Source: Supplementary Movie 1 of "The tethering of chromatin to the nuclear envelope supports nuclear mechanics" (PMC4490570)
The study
The authors ask how the attachment of chromatin to the inner nuclear membrane bears on the mechanics of the nucleus. They use Schizosaccharomyces pombe, which has no lamins, and measure nuclear shape in living cells and the stiffness of isolated nuclei.

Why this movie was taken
It is the wild-type, untreated example for the live-cell shape assay. The nuclear envelope is marked by Cut11-GFP, a membrane protein of the nuclear pore complex; cells analysed were in G2. Right: three z-slices (labelled 6, 5, 4; 0.4 µm apart) about the centre of one nucleus, GFP in grey, with the computer-fitted contour in red. Left: 3D rendering of the fitted contour, coloured by size of deformation (0 to 200 nm, dark blue to dark red). The top and bottom caps of the fit are noisier than the middle band. One stack every 2.5 s; the caption says 5 min, but the file has 86 frames and no printed clock. Scale bar 1 µm (slices).

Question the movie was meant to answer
Does the shape of a wild-type nucleus change over time, and if so by how much, where and for how long?

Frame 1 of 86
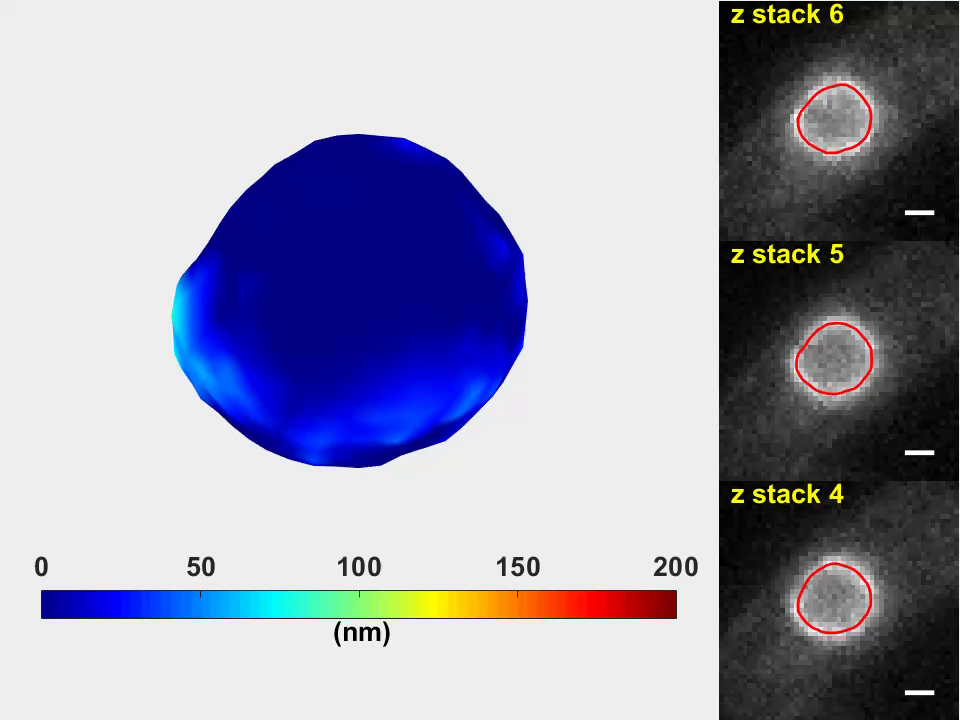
The nucleus of a living fission yeast cell sits in G2, closed and nearly spherical, with one shallow outward bulge. Cut11-GFP marks its nuclear pore complexes, which form a continuous rim about 2.5 µm across in all three slices. No bright Cut11 spots mark spindle pole bodies, as they do in mitosis, which fits interphase.

This double membrane has no lamina beneath it. From other work, chromatin is tethered to the inner membrane by proteins such as Heh1/Lem2, Heh2 and Ima1, and these links could supply the stiffness that lamins give animal nuclei. In interphase, microtubule bundles attached to the envelope, notably at the spindle pole body, push against the cell tips and so load the nucleus. The movie asks how far, where and for how long an untreated wild-type envelope yields.

Most of the surface now lies near zero deformation. One flank is displaced by about 70 nm, with a weaker band of roughly 30–50 nm along the adjoining edge; the slice contours show a blunt corner on the same flank. That displacement is smaller than a camera pixel, so it rests on the fit. Microtubule pushing is a plausible cause, but microtubules are unlabelled, and one frame cannot separate a transient fluctuation from a lasting irregularity.

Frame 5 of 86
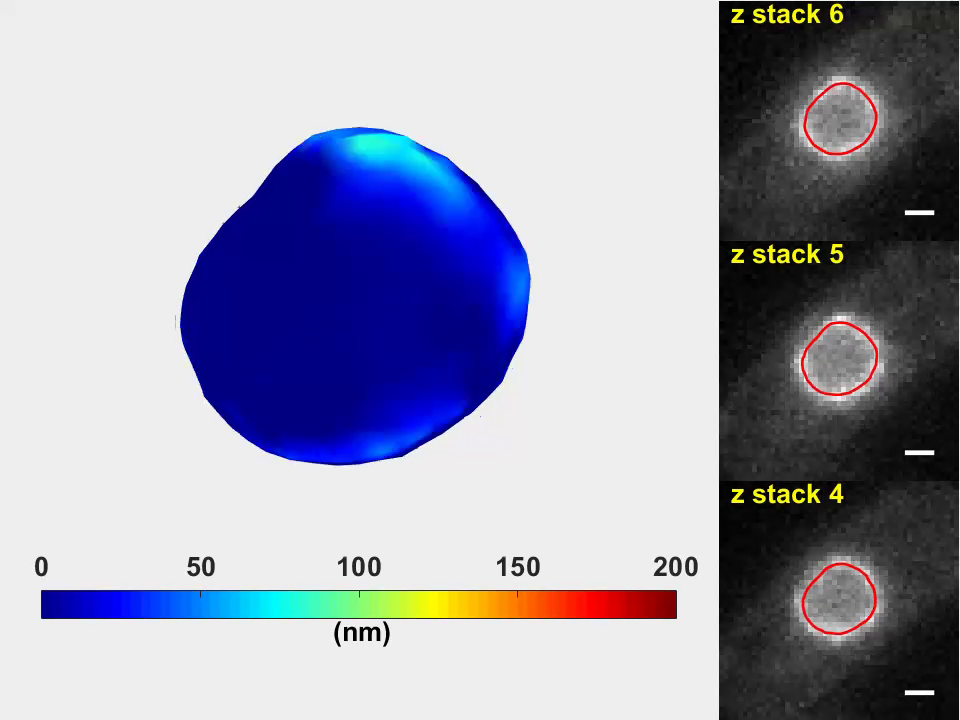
The nucleus has lost its first bulge and begun to yield elsewhere, so that deformation was no lasting irregularity. The flank displaced by about 70 nm fades over roughly 10 s to near zero. A flank about a quarter of the way round the rim stays at or below about 40 nm until the last 2.5 s, then reads about 80 nm. Because this new peak rests on one time point, it could still be fit noise, as could the weak band that flickers along another edge.

The fading of the first flank could be a small elastic recovery of the envelope and its tethered chromatin, perhaps after a microtubule bundle shortened or shifted, though the microtubules are unseen. A displacement this small could equally be a passing fluctuation or a fit error. The whole field, cell background included, also jumps once by about 0.17 µm, which is a recentring of the image and not movement of the nucleus.

One correction: the flank between the two bulges reads zero although its contour lies 60–80 nm inside its average place, so the scale counts only outward displacement, and near-zero areas need not be undeformed.

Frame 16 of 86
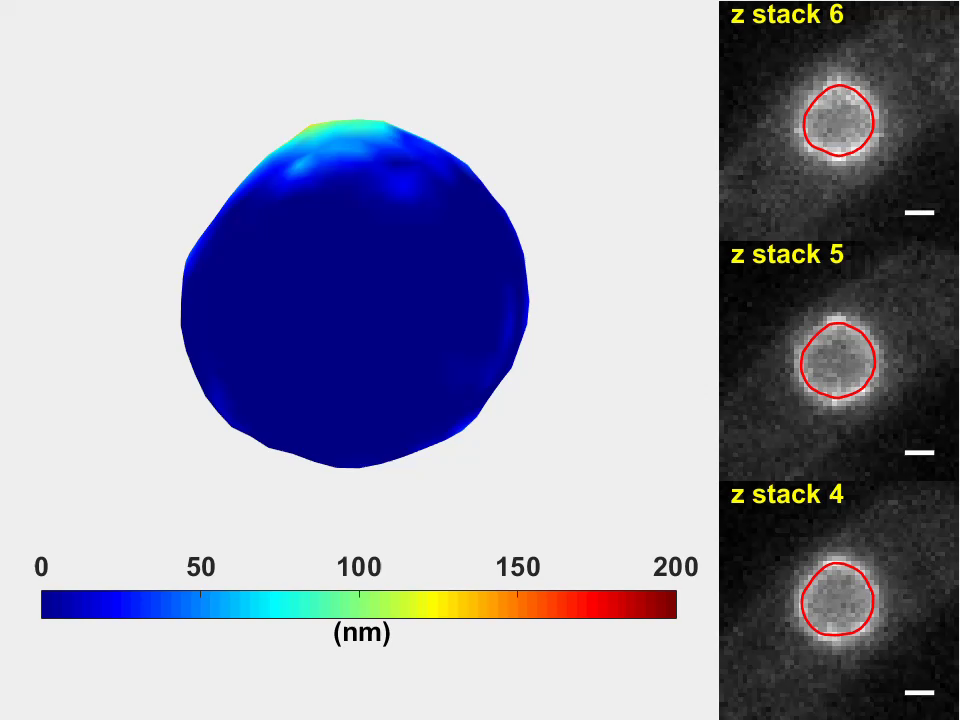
The nuclear envelope is pushed out on one flank, then recoils part of the way. The flank that had just risen first dropped back to about 40–60 nm, so that early peak was not yet a sustained push. Within the next 5 s it jumped to about 140 nm. It stayed at about 140 nm or more for some 12 s, cresting near 180 nm at 30 s, and over the last 5 s has fallen to about 95 nm.

The slice contours agree: even when centred on the nucleus, they stand out by roughly 100 nm on this flank in several consecutive stacks, against a stack-to-stack scatter of about 20 nm. The bulge is therefore a real change of shape, although the wandering of the exact peak and the weak patches on the opposite flank may be noise. It faces obliquely between a cell tip and a long side.

A fast, local rise followed by recoil suits a transient load on an elastic shell, probably a microtubule bundle pushing or pulling through its envelope attachment; force from chromatin inside is also possible. The remaining bulge could mean lingering load or slow, viscous relaxation, so elastic recovery is not yet complete.

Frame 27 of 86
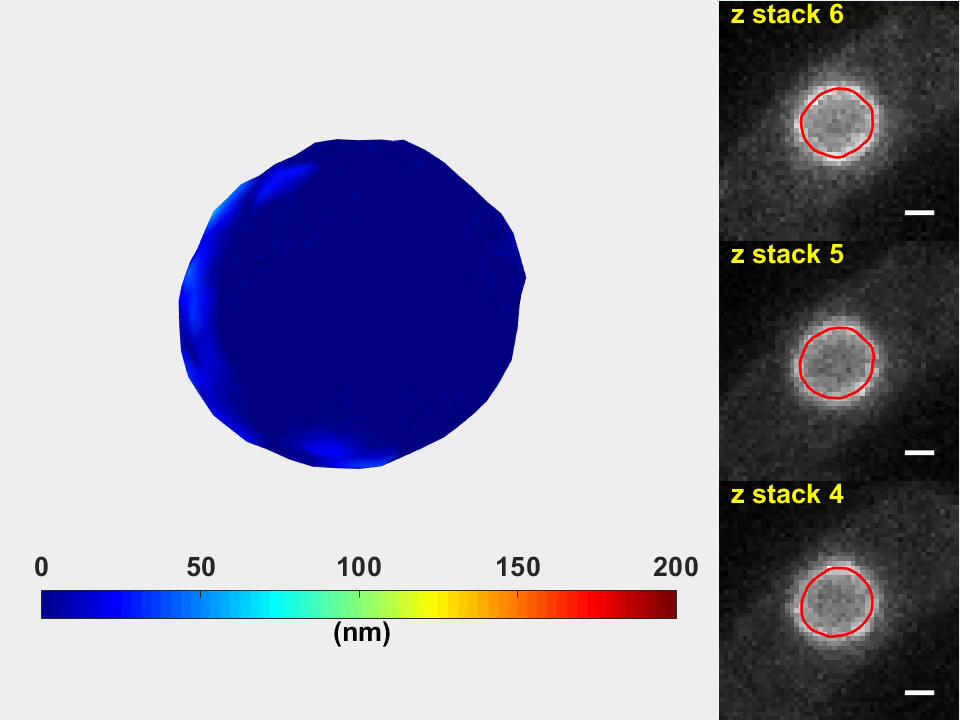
The nucleus finishes recovering from its large deformation: the flank once pushed out by up to about 180 nm holds near 100 nm for another 2.5 s, sinks to about 55 nm by 5 s and is near zero by 10 s. It stays there for the rest of the interval, and the slice contours lose their taper and become rounder. The bulge thus lasted nearly half a minute and left no lasting dent or stretch, so the question of incomplete recovery is settled.

A fall spread over about 15 s fits an envelope and tethered chromatin that spring back with viscous drag, but a load withdrawn gradually, such as a shortening or detaching microtubule bundle, would look the same.

Since then, only weak patches of about 40–70 nm have appeared, first on neighbouring and opposite flanks, then on other edges. They change place within seconds, so they may be thermal or small active fluctuations, or fit noise. The very first bulge of the movie, also about 70 nm, was no larger than these.

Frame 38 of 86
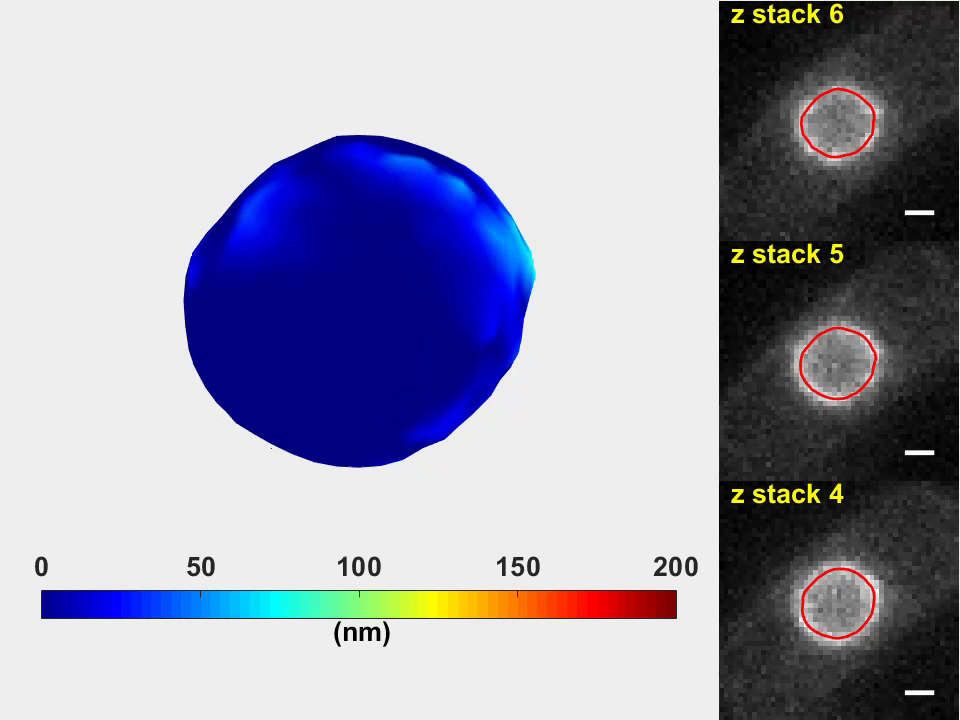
The nucleus stays near its resting shape for these 27 s: no flank is pushed out beyond about 80 nm, roughly half the earlier peak, and the Cut11-GFP rim stays closed and nearly round. The recovery therefore holds, and a large push is an occasional event here rather than a steady state.

The small displacements are not entirely random, however. One side of the envelope stays weakly raised for about 17 s, its peak of 60–75 nm wandering along that side, while a patch across the nucleus lasts about 12 s and then fades. This persistence qualifies my earlier remark that such patches change place within seconds, and makes frame-by-frame noise a less complete explanation.

Slow, weak movements of the envelope and its tethered chromatin, or light microtubule loads that shift position, could produce this. So could a slightly off-centre fit, which would raise one side broadly. The slice contours change too little to decide.

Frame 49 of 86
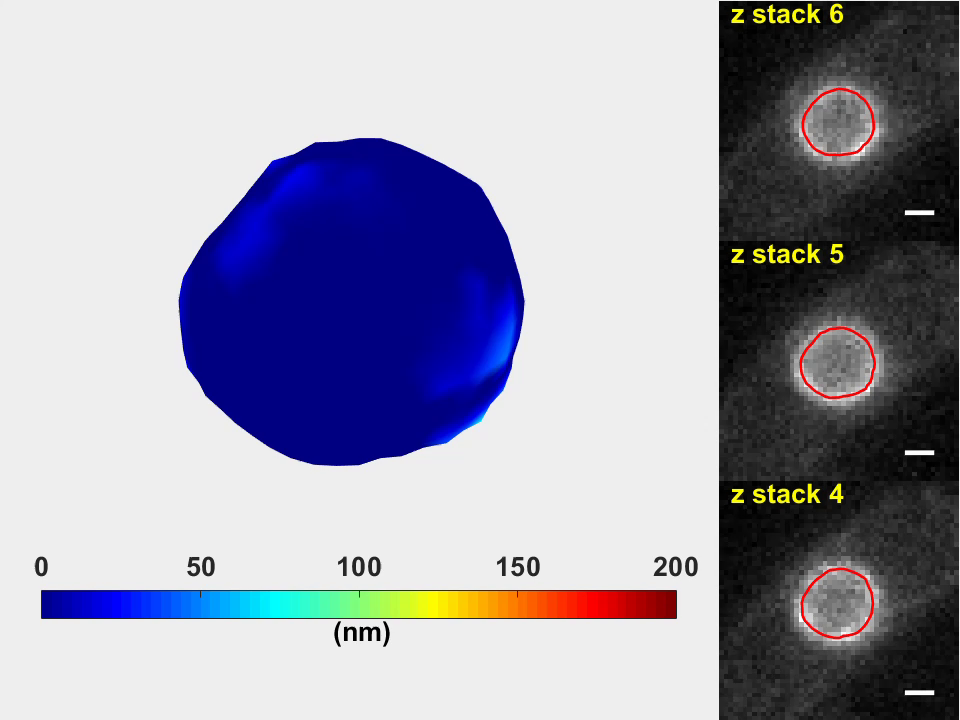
The nucleus stays near its resting shape for most of these 27 s, but at the start its envelope is briefly displaced outward on the side that was already weakly raised. Within 2.5 s that flank jumps from about 60 to about 120 nm, facing obliquely between a cell tip and a long side. It then falls back to about 75–85 nm for 5 s and is near zero some 12 s after the peak, so it leaves no dent.

The same side was raised before and after, and the centred contours extend there by roughly 30–50 nm, so some real displacement is likely. Only one stack exceeds 100 nm, however, and a small fit or centring error could have exaggerated it. A short microtubule contact would suit so brief a peak, as would a shift of chromatin inside; neither is labelled.

Elsewhere, a broad crescent spreads over the adjoining side at about 45–80 nm and is largely gone within about 7 s, while another, across the nucleus, reads about 90 nm in one stack and vanishes in the next. Such crescents more probably reflect small envelope and chromatin fluctuations or fitting errors. The Cut11-GFP rim stays closed and nearly round throughout.

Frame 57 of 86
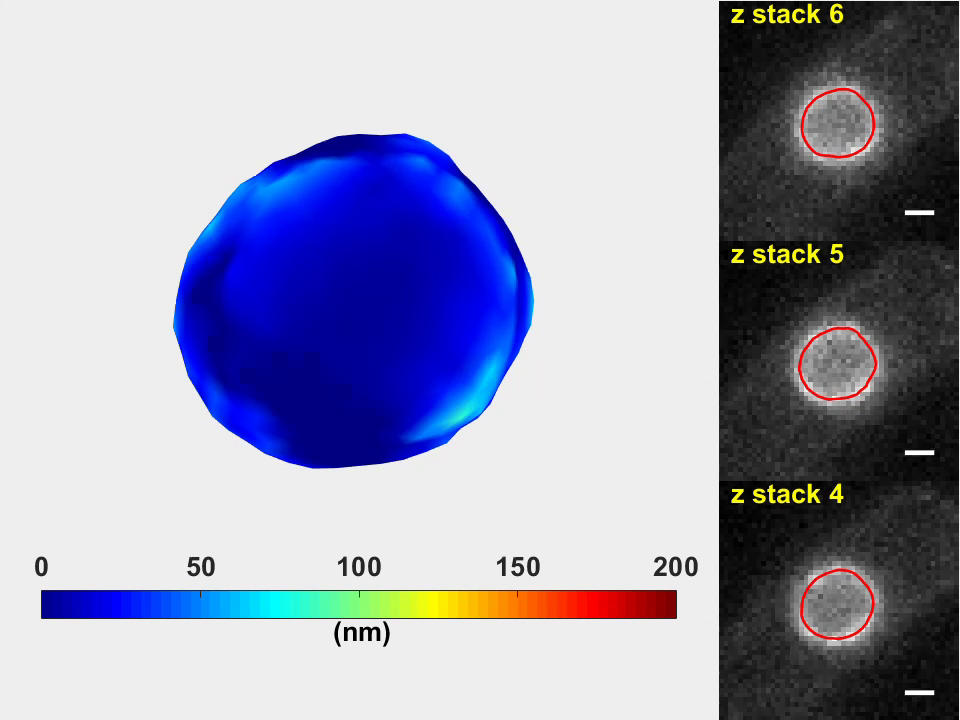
The nucleus stays close to its resting shape for another 20 s. Its envelope flexes weakly on two roughly opposite flanks: one rises to about 70 nm, dips to about 45 nm, returns to 75–80 nm and has largely faded 5 s later, while the other stays raised, mostly at 30–50 nm but about 85 nm in one stack. These flanks face the cell's long sides, not its tips, so microtubules pushing along the cell axis are a less obvious cause.

In that same stack, 5 s before the end, the envelope also flattens on a third flank: all three slice contours lie about 70–90 nm inside their usual place and return within 2.5 s. The scale reads zero there because it counts only outward displacement. Agreement between the slices argues against random noise in each, but one stack cannot separate a real dent from a shared fitting error.

In the last 2.5 s, displacement rises around most of the rim, to about 80 nm on the second flank. Real swelling that fast would need an abrupt gain in nuclear volume, so a looser fit is more likely, and the Cut11-GFP rim looks unchanged. Whether that flank is starting a true bulge cannot be judged from one time point.

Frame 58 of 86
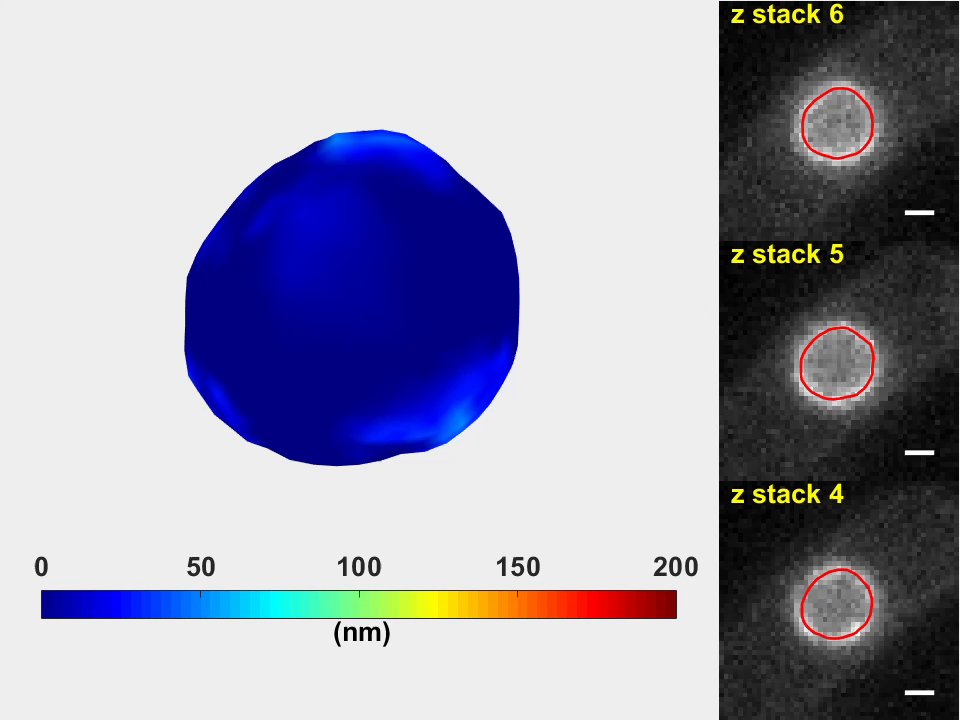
The nucleus is back near its resting shape within 2.5 s, so the rise around most of the rim was not swelling. Water and solutes would have to enter and leave the nucleus implausibly fast to expand and shrink it that way, and the Cut11-GFP rim has not visibly changed, so a loose fit at that one time point remains the best explanation.

The flank that read about 85 nm now reads about 45–50 nm, and therefore was not starting a large bulge like the earlier one of about 150 nm. It does stay slightly raised in the same place, so a weak, real outward displacement may lie beneath the noise. The opposite flank is near zero, which gives no support at this moment to the paired elongation I suggested. A new patch of about 50 nm on another edge rests on one time point. Jumps of 30–40 nm between neighbouring stacks suggest how cautiously such small displacements should be read.

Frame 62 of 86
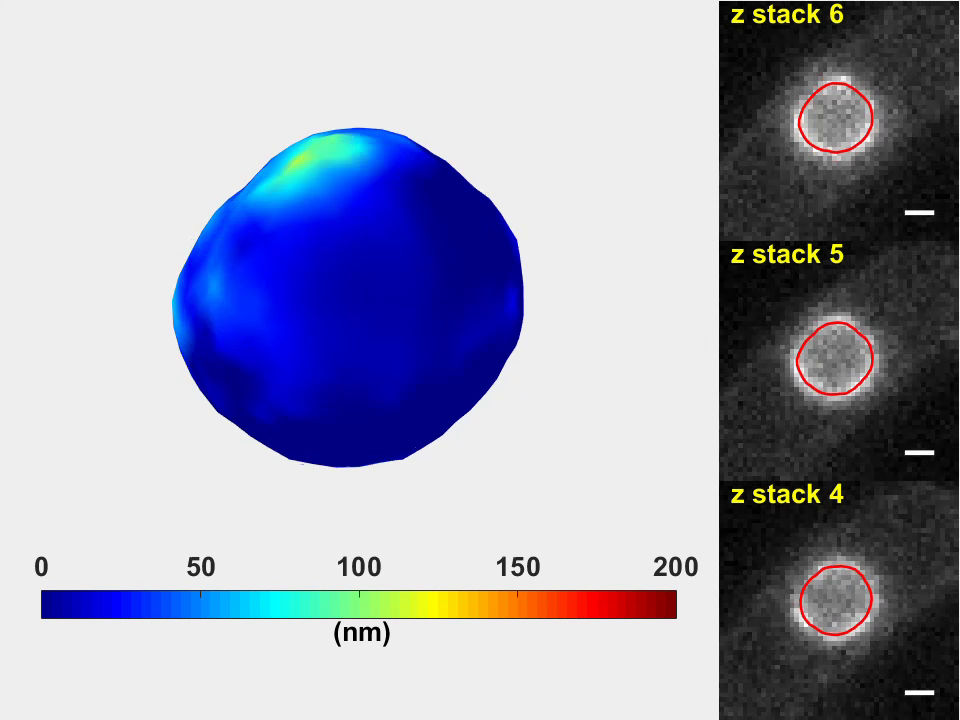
The nuclear envelope reads displaced outward on one flank again, facing a long side of the cell, in its strongest deformation since the single stack at about 120 nm. The flank was near zero, rises to about 75 nm, holds near 70 nm, then jumps within 2.5 s to about 105 nm along a broad stretch. The displacement stays near that height at the last time point, but its peak slides along the rim and the area behind it falls to about 50 nm.

Four successive stacks show this side raised, so noise alone is unlikely. The slice contours barely support a change of shape, however: centred on the nucleus they extend here by about 10 nm, where the first large bulge gave about 100 nm. The nucleus creeps about 0.05 µm toward the raised side, and a small shift of the whole nucleus could register as displacement on that side. A larger one-step jump of the picture is shared by the background, so it is only recentring.

A microtubule bundle could push the whole nucleus a little or bend the envelope away from the mid-plane; shifting chromatin or drift could also contribute. No recoil is visible yet.

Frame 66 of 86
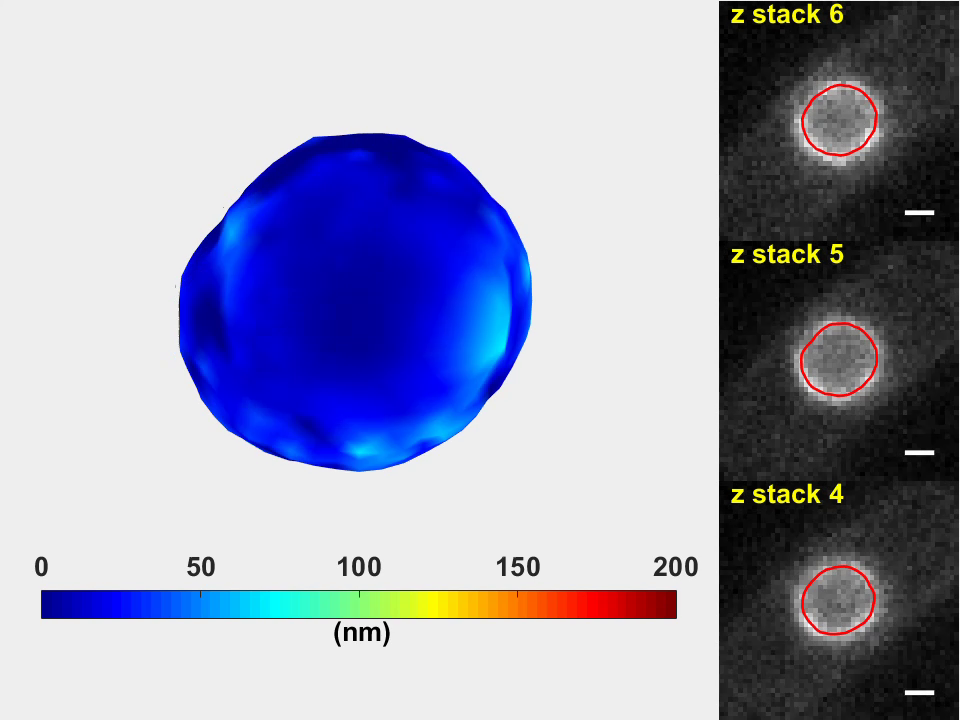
The raised side of the nucleus subsides, unevenly, over about 10 s. The site that read about 105 nm drops to about 75 nm in 2.5 s and about 40 nm by 5 s, but adjoining stretches of the same side still read 80–85 nm through 7.5 s. Only in the last 2.5 s does the whole side fall to about 50 nm or less. Displacement above 100 nm lasted just two stacks.

The slice contours keep almost the same shape meanwhile. The nuclear centre creeps a further 0.08 µm or so toward the raised side, then returns about 0.04 µm as that side drops. Much of the rise and fall could therefore be a small movement of the whole nucleus, as a microtubule bundle pushing on it would produce, or drift, rather than bending of the envelope. The speed of this fall is accordingly weak evidence for how fast the envelope and its tethered chromatin spring back.

In the last step the opposite flank reads about 70 nm, but most of the rim rises with it. That resembles the earlier one-stack rise put down to a loose fit, so the new patch is not yet another push.

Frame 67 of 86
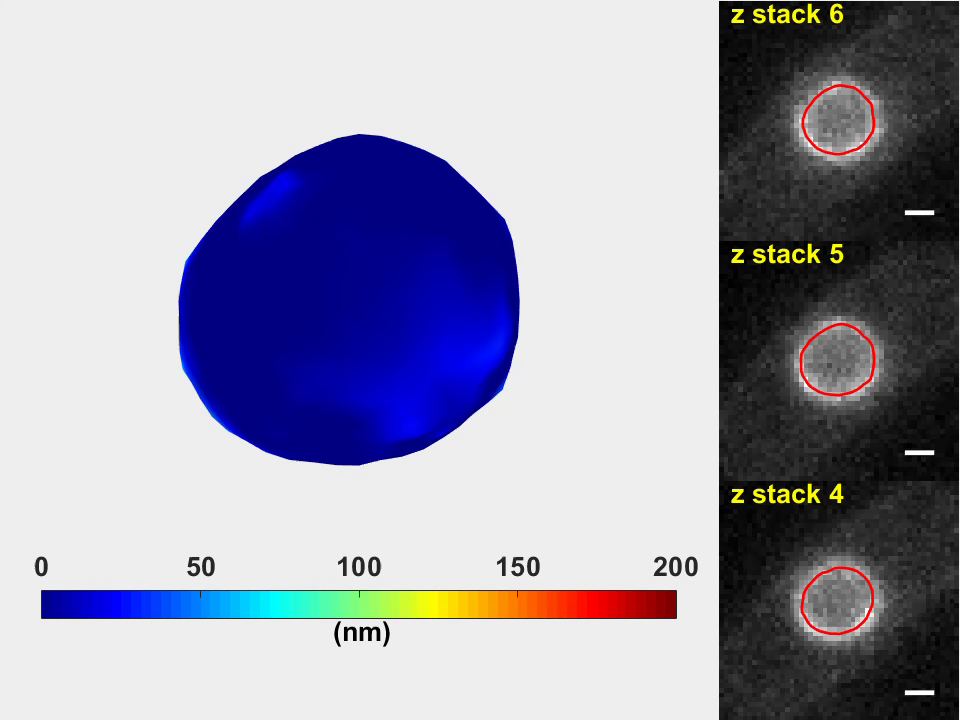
The nucleus settles close to its resting shape: the flank that had just read about 70 nm falls to about 30 nm within 2.5 s, so it was not the start of another push. The side that had read about 105 nm does not rise again either and is now below about 35 nm. Its recovery is therefore complete and has left no dent, as expected if the envelope and its tethered chromatin spring back, or the nucleus slips back, once a load drops.

The same flank and a thin strip across the nucleus remain faintly raised, at about 30 nm. These could be small envelope fluctuations, but weak patches spread over several edges in the last stack have mostly vanished together, which fits a looser fit at that time point better than several loads released at once. The fitted contours shrink by about 20 nm in mean radius, too abrupt for a real loss of volume, and the Cut11-GFP rim looks unchanged. A straighter stretch of contour reads zero, so slight inward flattening there cannot be excluded.

